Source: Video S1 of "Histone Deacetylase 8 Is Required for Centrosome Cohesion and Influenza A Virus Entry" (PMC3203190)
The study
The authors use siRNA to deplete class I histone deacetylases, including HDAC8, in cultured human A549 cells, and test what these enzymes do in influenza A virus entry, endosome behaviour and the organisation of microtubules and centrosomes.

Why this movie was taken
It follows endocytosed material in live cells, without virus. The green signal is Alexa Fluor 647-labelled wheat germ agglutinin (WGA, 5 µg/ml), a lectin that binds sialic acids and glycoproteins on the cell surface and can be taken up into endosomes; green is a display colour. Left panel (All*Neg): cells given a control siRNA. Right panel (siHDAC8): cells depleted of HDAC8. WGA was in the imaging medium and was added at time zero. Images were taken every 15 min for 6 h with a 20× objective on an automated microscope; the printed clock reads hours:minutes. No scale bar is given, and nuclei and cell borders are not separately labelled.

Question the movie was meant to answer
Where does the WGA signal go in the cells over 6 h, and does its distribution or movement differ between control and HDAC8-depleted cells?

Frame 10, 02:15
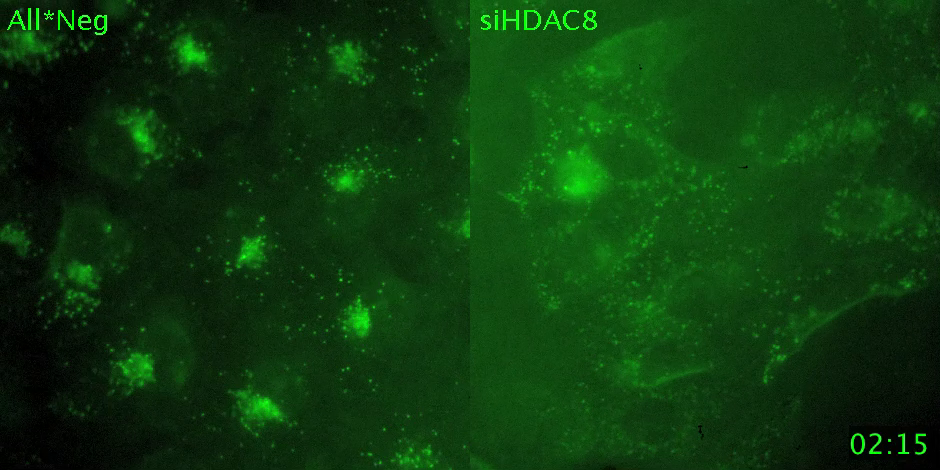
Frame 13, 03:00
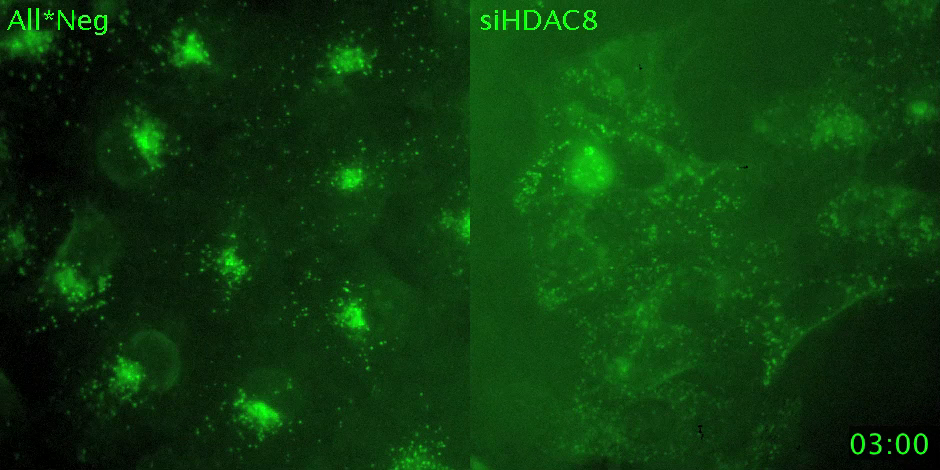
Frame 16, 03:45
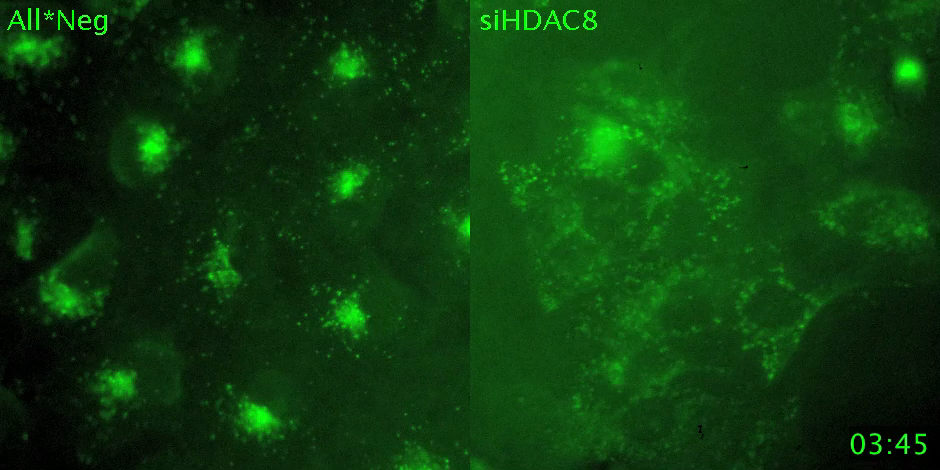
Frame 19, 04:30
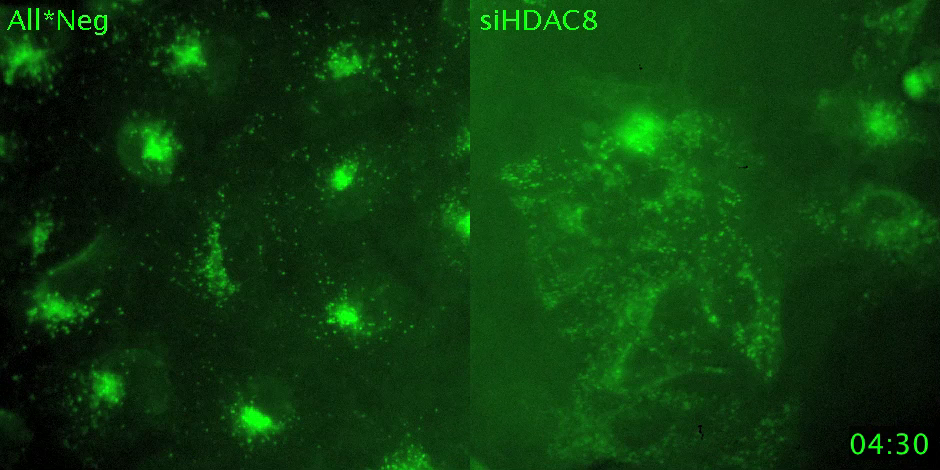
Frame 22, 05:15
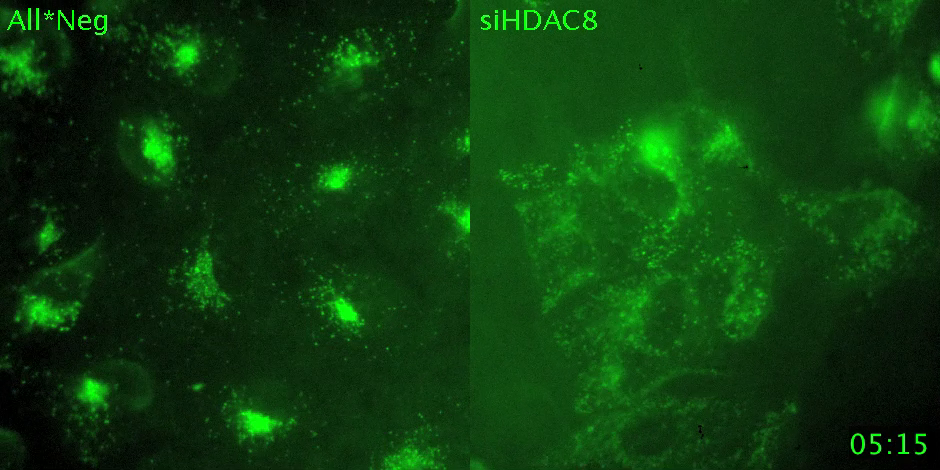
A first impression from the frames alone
Endosomes collect as lasting tufts at cell tips, not just at random. HDAC8-depleted cells do not seem to scatter WGA puncta evenly. A tuft of relatively bright puncta stays at the far left corner of the colony from about 02:15 to 05:45, far from any visible nucleus. A smaller group marks the corner below it. Another fills the pointed tip beside the open space until that tip is withdrawn after 04:30. Peripheral microtubule plus ends usually lie in such tips, so the phenotype may include outward-biased positioning or retention as well as loss of a central focus. The notes treat it mainly as missing convergence. Thicker cytoplasm or trapped membrane at tips could give the same picture.

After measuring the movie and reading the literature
Swallowed label clumps in some cell corners
In the one filmed colony of human lung cells lacking HDAC8, swallowed label was not spread evenly but formed lasting clumps in two of the pointed corners; whether this reflects a special holding place or only thicker cytoplasm was not tested.

The tests that would establish a mechanism cannot be run on this movie: it has no cell-volume marker, no surface wash, no microtubule or motor label and no second colony. What follows concerns two corners of one colony.

In control cells the internalised lectin gathers beside each nucleus; after HDAC8 depletion the puncta stay scattered, as the authors report. The scatter is not even. A search for the richest sites, made without telling it where to look, puts the far-left corner first or second in five of five frames and the free-margin tip first or second in three of five. The left corner stays in the top few per cent of the colony from 02:30 to 05:30. The third named corner is only modestly rich. Of 14 corner-frames chosen by angle, eight reach the 95th percentile, five of them the left corner; the right corner does not. The edge as a whole is not enriched, and a stricter count in larger discs does not support the free tip consistently. So some corners hold tufts; endosomes do not generally move outward.

Their history is informative. The left tuft builds as a bridge to material at the panel edge withdraws, although total puncta also rise. When the free tip withdraws, its tuft travels inward with the cell and stays dense for about 45 minutes. That fits endosomes held in a crowded, retracting corner, but holding was not measured: my persistence test was uninformative. The left corner also has more diffuse label, as thick cytoplasm or folded membrane would give. Puncta exceed a simple fit on diffuse label, but that label is not a volume marker, so geometry stays open at about 25%.

The source adds context. In its fixed HDAC8-depleted cells microtubules are brightest or bundled at pointed corners, though control cells also send microtubules to their tips. Directed endosome motion is cut about fourfold and acetylated tubulin to a fifth; both speak against strong kinesin-driven outward transport. I favour retention at about 50%, with outward motor bias at about 15%. The authors describe peripheral dispersal but, in the passages I read, no corner tufts.

Lysosome pools in cell corners are known and set by Arl8, SKIP and kinesin-1; tip clusters follow RUFY1 or AP-3 silencing. What remains new is small: hours-long tufts in two corners of one HDAC8-depleted colony. Fast imaging with a volume marker, a sugar wash and control colonies with free corners would decide.

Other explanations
1. Geometry: thicker or folded corner holds more puncta in proportion, about 25%. For: at the left corner diffuse signal is 93-98 in frames 11-20, about 76 outside and 79-85 inside, percentile 87-94, so its excess rises about as much as the puncta do. Against: load exceeds a linear fit on diffuse signal and position by 3.2-5.9 SD, and free-tip diffuse signal is low (percentile 10-19), but the background is uneven and diffuse lectin is not a volume marker. Not excluded.
2. Outward motor bias (kinesin-1, Arl8/SKIP), about 15%. For: corner pools of lysosomes depend on Arl8/SKIP. Against: directed motion is reduced; tubulin acetylation, linked to kinesin-1 transport in other work, falls to 20% of control in siHDAC8; no general edge enrichment. Direction cannot be read from 15 min frames.
3. Surface- or substrate-bound WGA, about 7%. For: label stayed in the medium, no wash. Against: tufts build up gradually like other puncta and move with the cell.
4. Chance clustering chosen by eye, about 3% for the left corner (rank 1-2 in 5 of 5 frames), more for the lower corner; frames are not independent.
5. Dust, gain or frame artefact: rejected.

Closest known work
Nearest: PMC3240744 (opened by passages). Arl8/SKIP link lysosomes to kinesin-1; in triangular micropatterned cells the corner pool is measured, rising with Arl8b/SKIP and falling on knockdown. Same: a corner pool of lysosomes. Differs: HDAC8, live uptake, a retracting colony.
PMC3483219 (opened by passages): RUFY1 or AP-3 silencing clusters CD63/LAMP1 at protrusion tips in HEK293T (55% and 75% of cells, 15% in control). Same: tip clusters after knock-down; differs in gene and in new protrusions.
PMC10425843 (opened by passages): centrosome amplification shifts endosomes outward through KIF5B with raised tubulin acetylation; the source finds acetylation lowered.
PMC8938454 (opened by passages): RUFY3 depletion moves lysosomes outward, including in A549.
PMC7737607 (opened by passages): dynein and KIFC1 in retrograde transport; no tip or HDAC8 result in the passages.
PMC3203190 (source, opened): same movie, peripheral dispersal.
Left as new: only that, in one HDAC8-depleted colony, the dispersal is uneven, with hours-long tufts in two corners.

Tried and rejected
Pattern persistence by cross-correlation: left tuft 0.28-0.61, interior median 0.40, but unrelated (8+ frames apart) interior patches gave 0.37, so it cannot separate stable from exchanging puncta. Strict spot counts in 30 px discs: low counts within tufts, free tip not consistently rich. General edge enrichment: not found. My first reading that the free tip becomes ordinary on withdrawal depended on disc position; following the tuft, it stays dense through frame 22. Control maxima in frames 11 and 14 are a missed cluster. Distance to nuclei was not measured (no nuclear label). Thickness correction not possible.

